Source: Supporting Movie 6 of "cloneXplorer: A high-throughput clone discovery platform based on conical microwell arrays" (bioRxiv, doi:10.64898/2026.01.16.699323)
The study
The authors build an instrument that combines an incubator, a microscope and a cell picker. It films cells in arrays of small conical microwells at the bottom of 96-well plates, so that chosen cells can be retrieved and grown. Microwells are about 65 µm across at the bottom, spaced 130 µm centre to centre; cells are loaded at random, so the number per microwell varies.

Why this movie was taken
It is part of testing whether the platform suits primary human cells. Freshly thawed pan T cells from a donor were exposed to ThermoFisher Dynabeads (anti-CD3/CD28 activation beads) in AIM V medium with 5% human serum. A companion movie uses a different activator. The greyscale images appear to be transmitted-light brightfield, with no fluorescent marker shown. The main view shows many microwells; the upper-right inset is a magnified view, though which region it enlarges is not stated. Images are about 3 h apart, with the printed clock running from 2.5 to 130.6 h. Scale bar 200 µm (main view).

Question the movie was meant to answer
How do the contents of individual microwells change over time, if at all, and how similar are microwells across the field?

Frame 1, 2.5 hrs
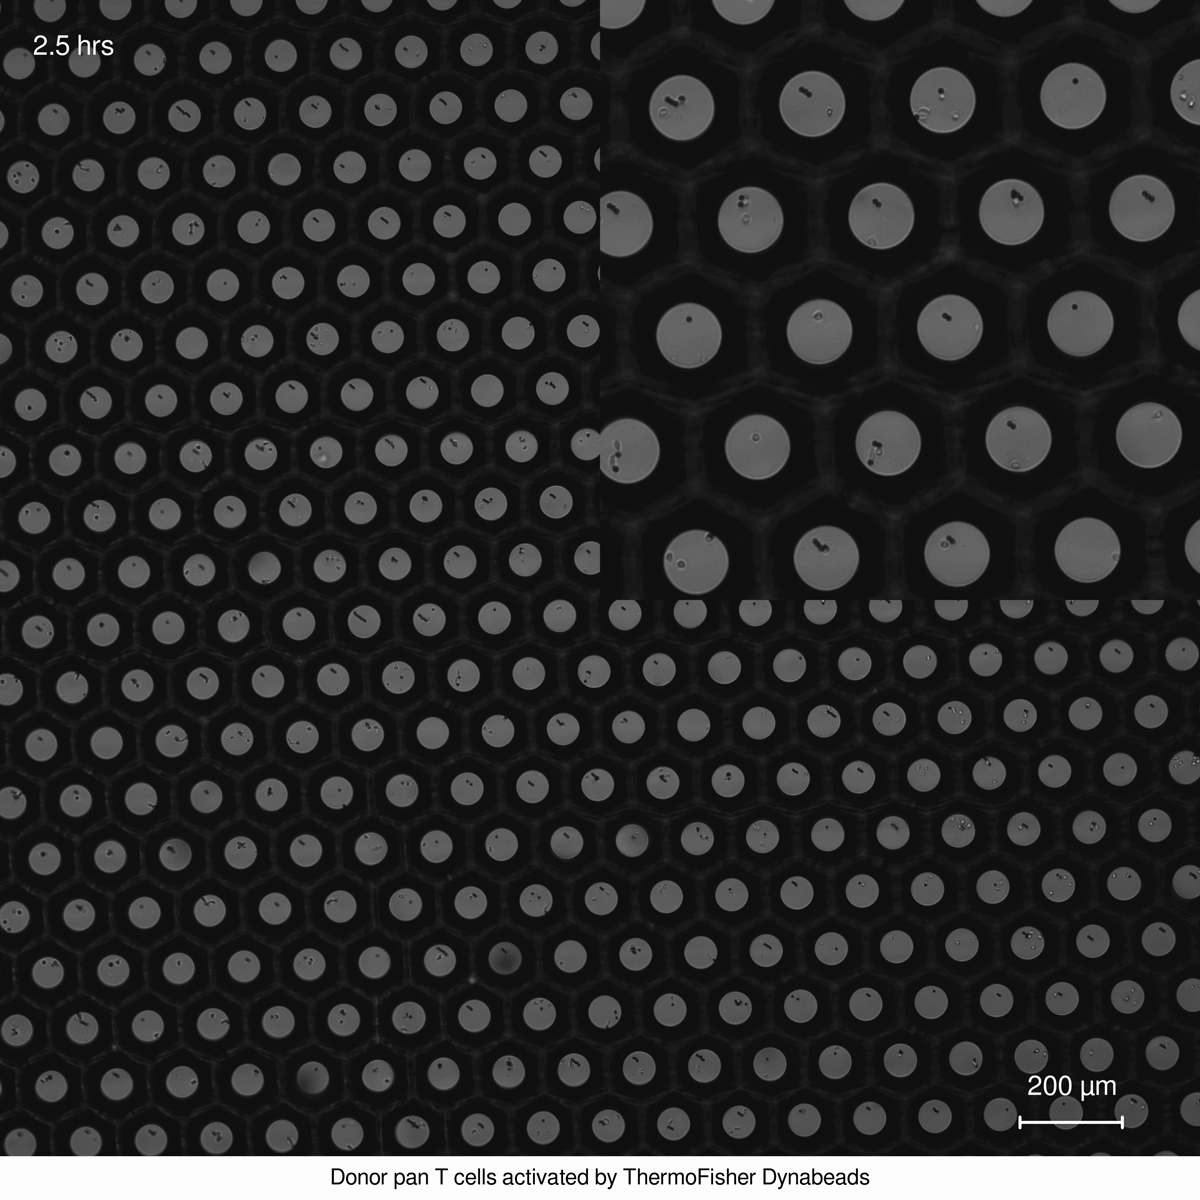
Resting donor T cells, freshly thawed and still small, share many microwells with a few activation beads. A pan T preparation normally holds both CD4 and CD8 cells, naive and memory, which brightfield cannot tell apart. The dense, opaque bodies, single or in short rods, are most likely the Dynabeads, and the pale, round, bright-rimmed bodies the cells. From other work, anti-CD3 on a bead engages the T-cell receptor while anti-CD28 supplies costimulation. Together they drive calcium and NF-κB signalling, then IL-2 production and IL-2 receptor expression. The cell grows over roughly a day, usually divides first after one to two days, and then divides faster.

Because the microwells confine cells in small groups, the movie can test which ones meet a bead, enlarge and found a clone, and which stay quiet or die.

At 2.5 h the system is at its starting point. In the magnified wells, some cells touch beads and others lie apart from them; three wells hold a single free cell with no bead in view, and several hold beads alone. Most cells are round and about bead-sized to slightly larger, with no blast-like enlargement or colonies. A few look elongated beside beads, possibly early polarisation or crawling. The wells therefore already differ in cell number and access to stimulus, before any proliferation.

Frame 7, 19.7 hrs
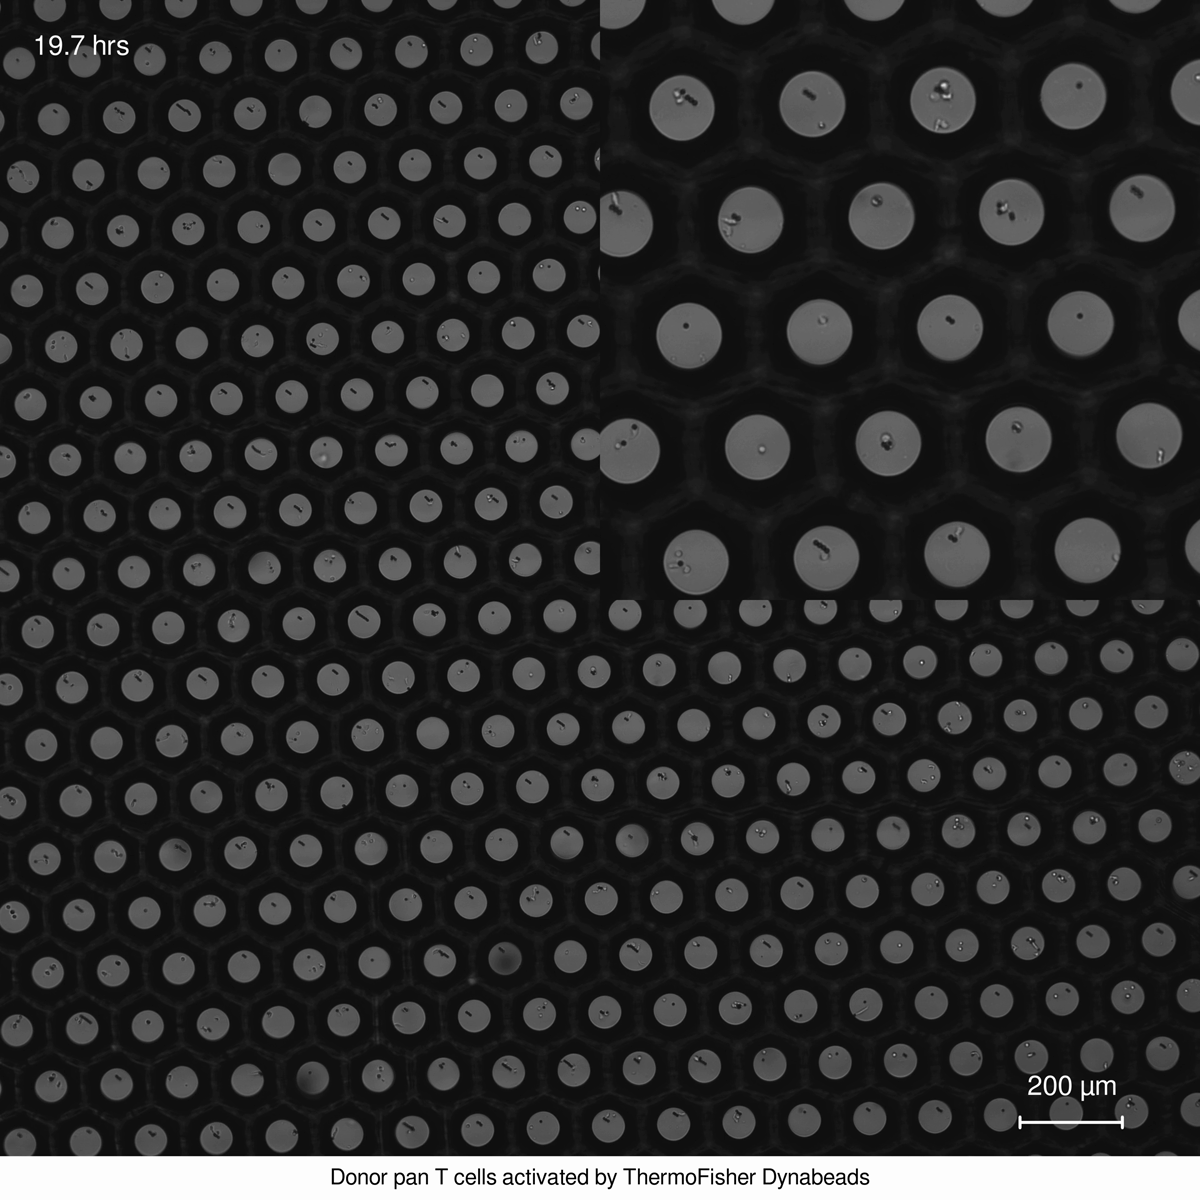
The T cells are now searching their microwells and engaging beads, still before any clear expansion. In two magnified wells, a cell that began at the wall, apart from its bead pair, reaches the beads, by 8.0 h in one and 10.7 h in the other, and remains beside them. Such lasting contact would let anti-CD3/CD28 sustain signalling, though brightfield cannot show whether these cells are activated.

Elsewhere, cells alternate between round and stretched forms and shift position between images, consistent with actomyosin-driven crawling. Beads in wells without a moving cell also wander, often by 5 to 15 µm between images, so bead displacement alone does not report a cell. Those bead rods stay intact and keep their angle, however, whereas several wells with cells have had beads pulled out of a group, with a cell stretched between them; that is better evidence of cell force. Three cells with no bead in view also change position and sometimes elongate, one for most of this period, so motility alone does not report activation.

I see no convincing blast enlargement or colony. At 19.7 h this fits the expected lag, when stimulated cells are probably building biomass before their first division.

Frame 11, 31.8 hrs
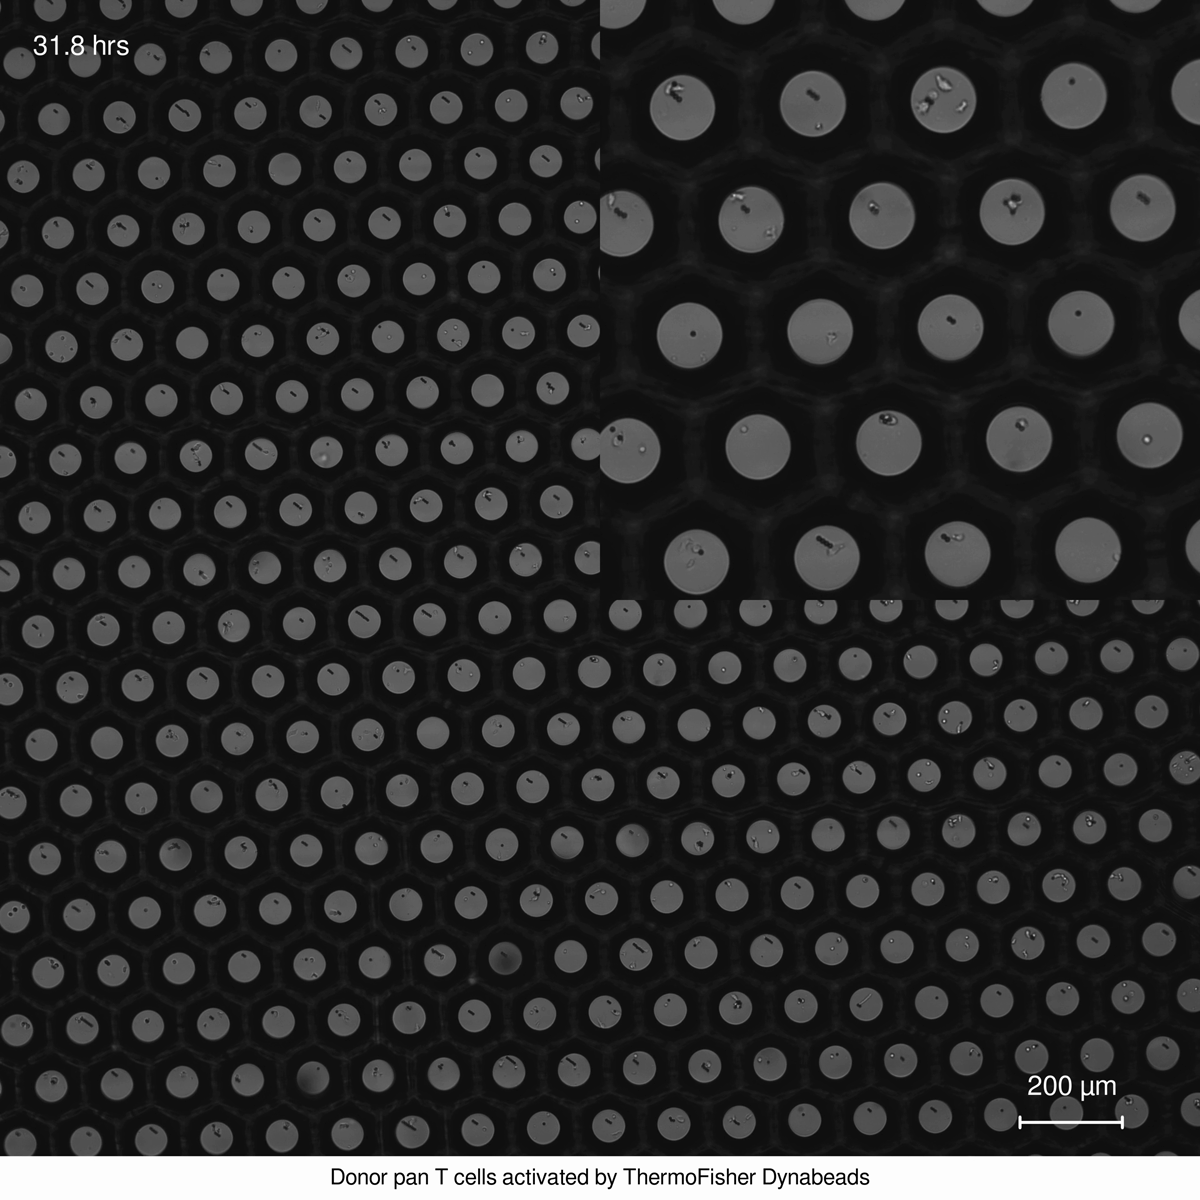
Bead-bearing T cells keep crawling, and a few have probably begun to enlarge, although none has clearly divided. One cell held on a bead rod rises from roughly 140 µm² in outline before 19.7 h to about 180 to 250 µm² by 31.8 h, while cells without beads stay near 130 to 150 µm². This could be early blast growth, but spreading alone would also enlarge an outline. In a magnified well with one bead and three cells, compact bodies likewise become broader and paler.

Bead contact varies from cell to cell. In one well, two cells leave their bead pair by 25.7 h and crawl apart; one is back near it by 31.8 h. In others, a cell stays beside its beads throughout, and in one the cell and beads lie together near the wall. In the most crowded well, the cluster loosens into separate bodies, but about four cells can be counted before and after, so this is dispersal and not a first division.

Of the cells with no bead in view, one stays small and round while changing position and another stretches from 28.7 h. Beads in wells without a moving cell also shift by up to about 10 to 20 µm, so shared movement of a cell and its beads does not by itself show pulling.

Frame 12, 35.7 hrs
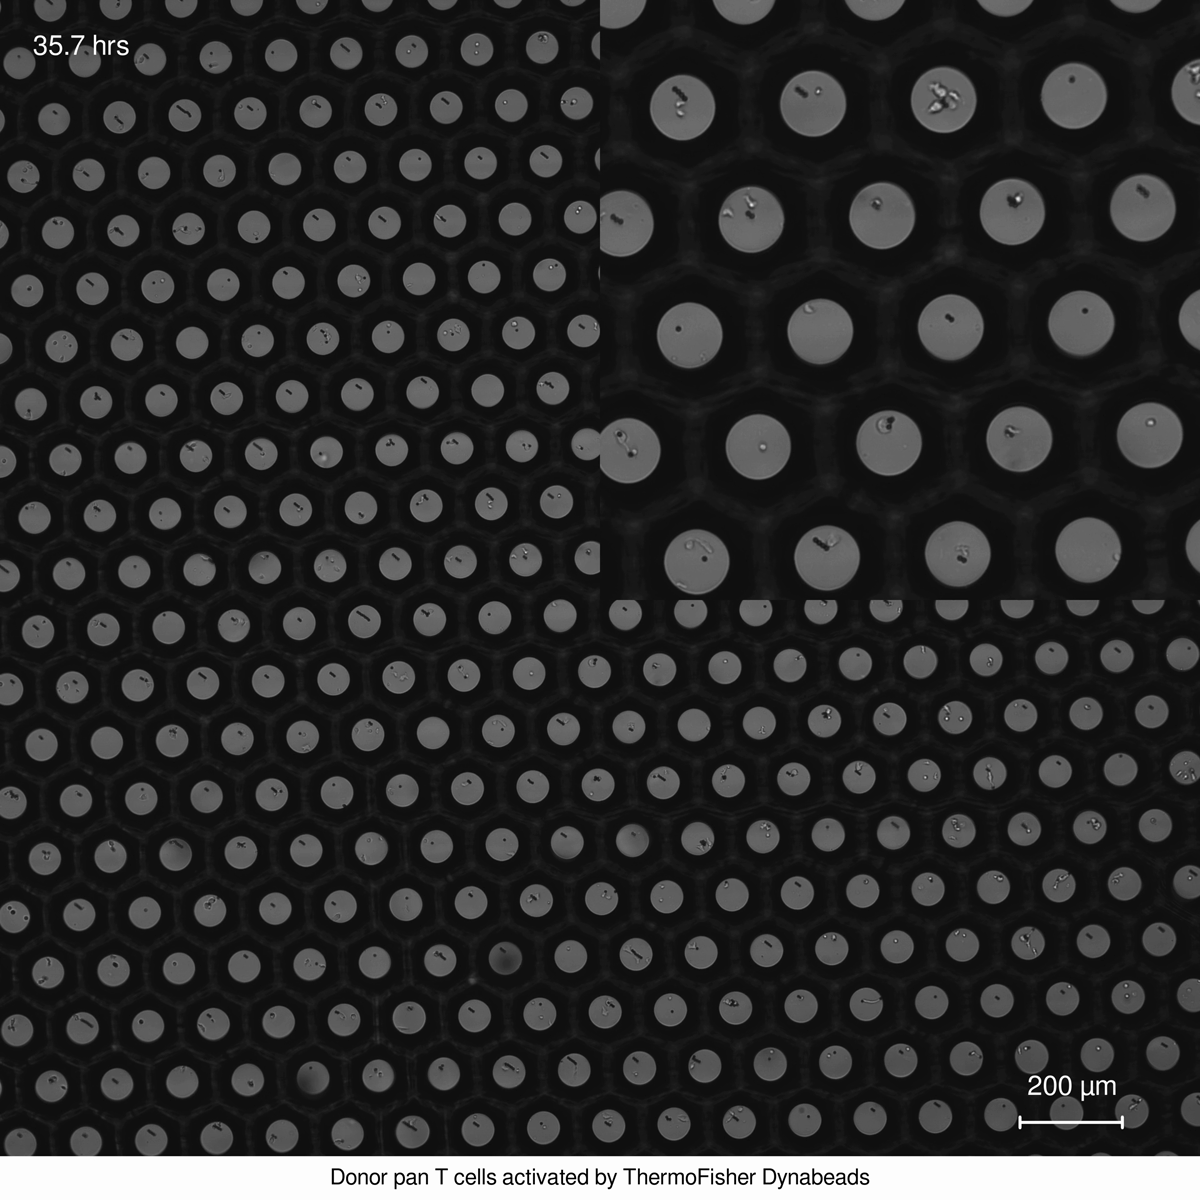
The T cells are still mainly crawling and handling beads, and I see no sustained gain in cell number by 35.7 h. In the most crowded magnified well, the separate bodies have gathered again around the beads and still number about four, which confirms that their earlier loosening was reversible dispersal.

Contacts differ from cell to cell. In one two-bead well, the cell already wrapped around one bead sends a thin process to the other bead, where a small round cell now also sits; the round cell has not itself changed shape. In a neighbouring part of the view, a cell and its bead pair have both moved from near the wall to the centre. The cell may have hauled them, but beads without a cell wander comparable distances in one interval. In the single-bead well, the cells lie off the bead, two elongated and one still round. A cell clasping beads near the wall looks broader and rounder, the best blast candidate here, though spreading or a clearer view around the beads could explain it.

Of the bead-free cells, two are small and round while another crosses its well.

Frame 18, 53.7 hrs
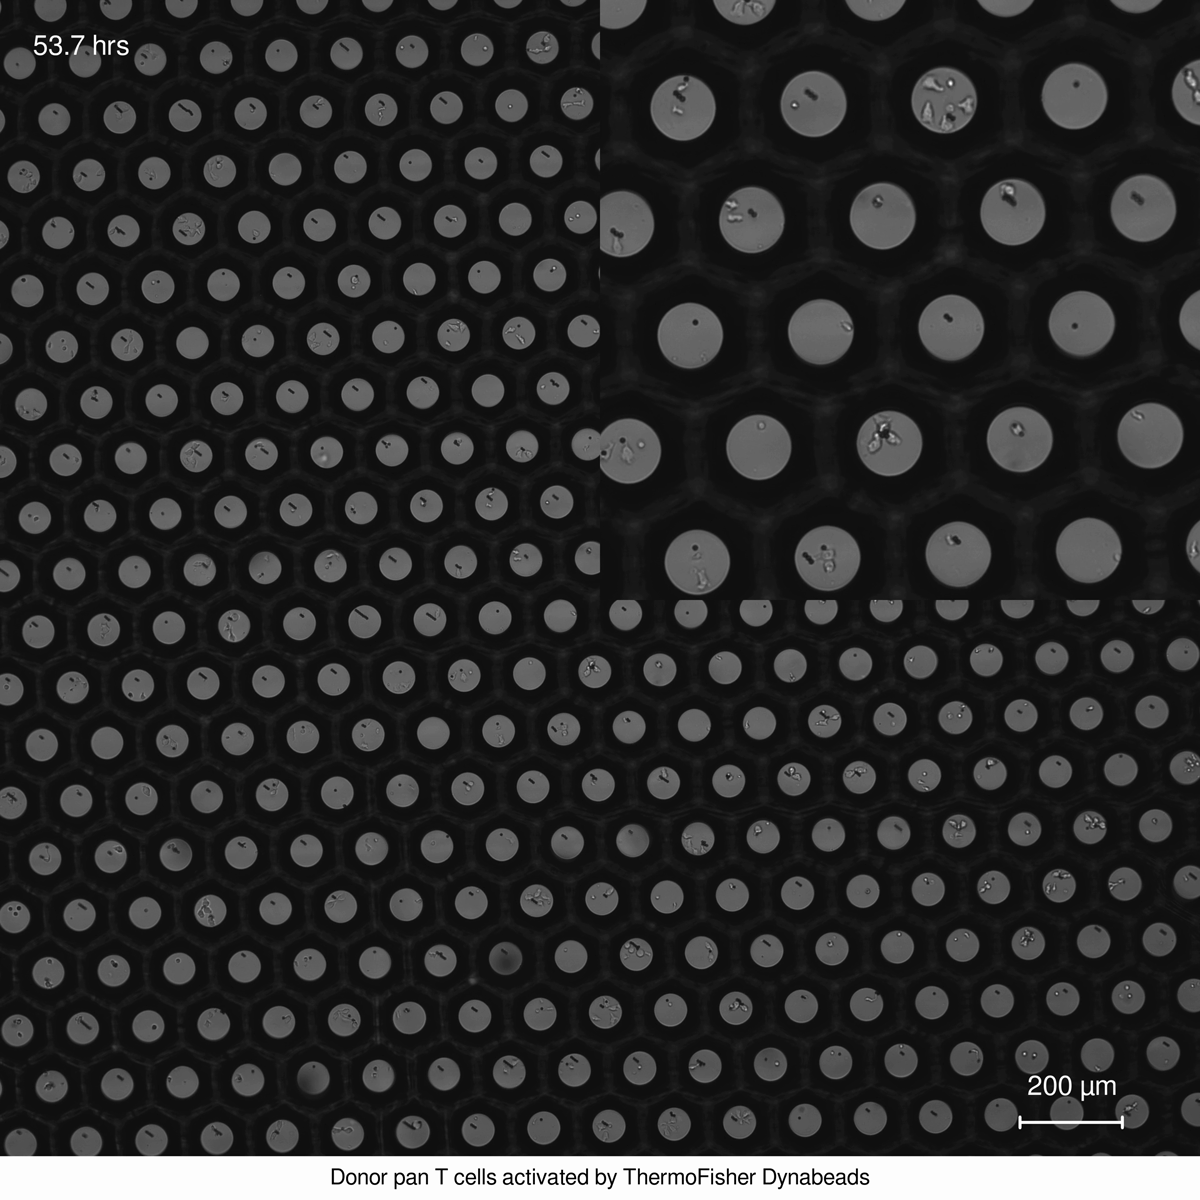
Some bead-engaged T cells have now grown into blasts and divided, the first convincing expansion in the movie. The blast candidate near the wall proves a good call: its outline roughly doubles by 41.7 h, two large bodies flank its beads by 44.7 h, and at 53.7 h three, perhaps four, elongated cells radiate from the beads. No cleavage was caught, but the gain persists. The most crowded well divides over the same gap: two of its four cells swell into large spheres at 41.7 h, and by 44.7 h six cells lie apart, which dispersal cannot explain. Such ballooning is what a T cell does on entering mitosis. A third, two-bead well also goes from one large bead-engaged cell to two by 44.7 h, while its small round companion stays unchanged. In the neighbouring well with a bead rod, the division comes a little later, with two touching cells by 50.7 to 53.7 h. First divisions near 42 to 50 h fit the expected one to two days of growth.

Bead contact is not sufficient by this time: two bead-associated cells remain single and small. The bead-free cells also remain single, round or crawling. Differences in T-cell subset, signal strength or local IL-2 could explain this uneven timing.

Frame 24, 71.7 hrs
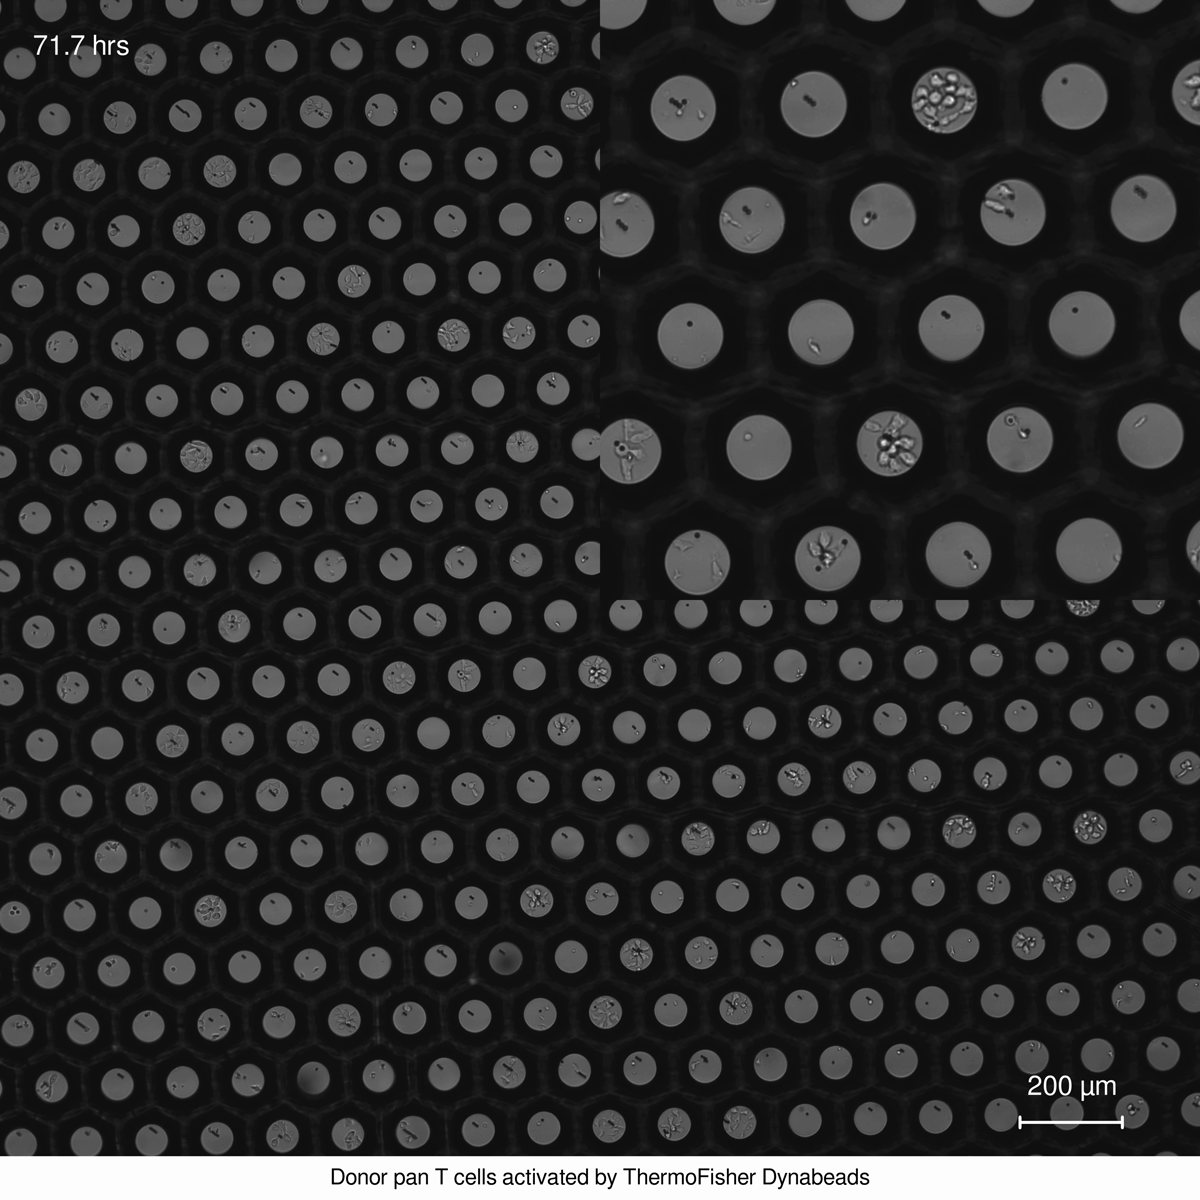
Activated T cells are now expanding clonally in a minority of microwells, and the gap between responders and quiet wells widens. The blast well goes from three or four cells at 53.7 h to about eight by 65.7 h. If few cells die, that implies a doubling time near 8 to 9 h, or up to 12 h if a fourth cell was hidden at the start. This is quick beside modelled averages of 15 to 19 h for human T cells stimulated with a plant lectin (PMC5473582). Its cells bunch beside the beads at 62.7 h, spread to the walls by 65.7 h, then form a rosette around the beads by 71.7 h, so bead contact and adhesion between cells look repeatedly reversible.

The most crowded well reaches about a dozen cells by 71.7 h, several of them large and round. Two slower responders, each a single enlarged cell on its beads until 62.7 h, become two bodies at 65.7 h and stay two at 68.7 h, probably first divisions some 20 h after the earliest ones. In one of these wells the daughters look unhealthy by 71.7 h, one swollen into a ring around a bead.

Other bead-bearing wells keep only one to three cells. The bead-free cells stay single; a usually round one briefly stretches at 65.7 h, so it was alive and quiescent, not dead.

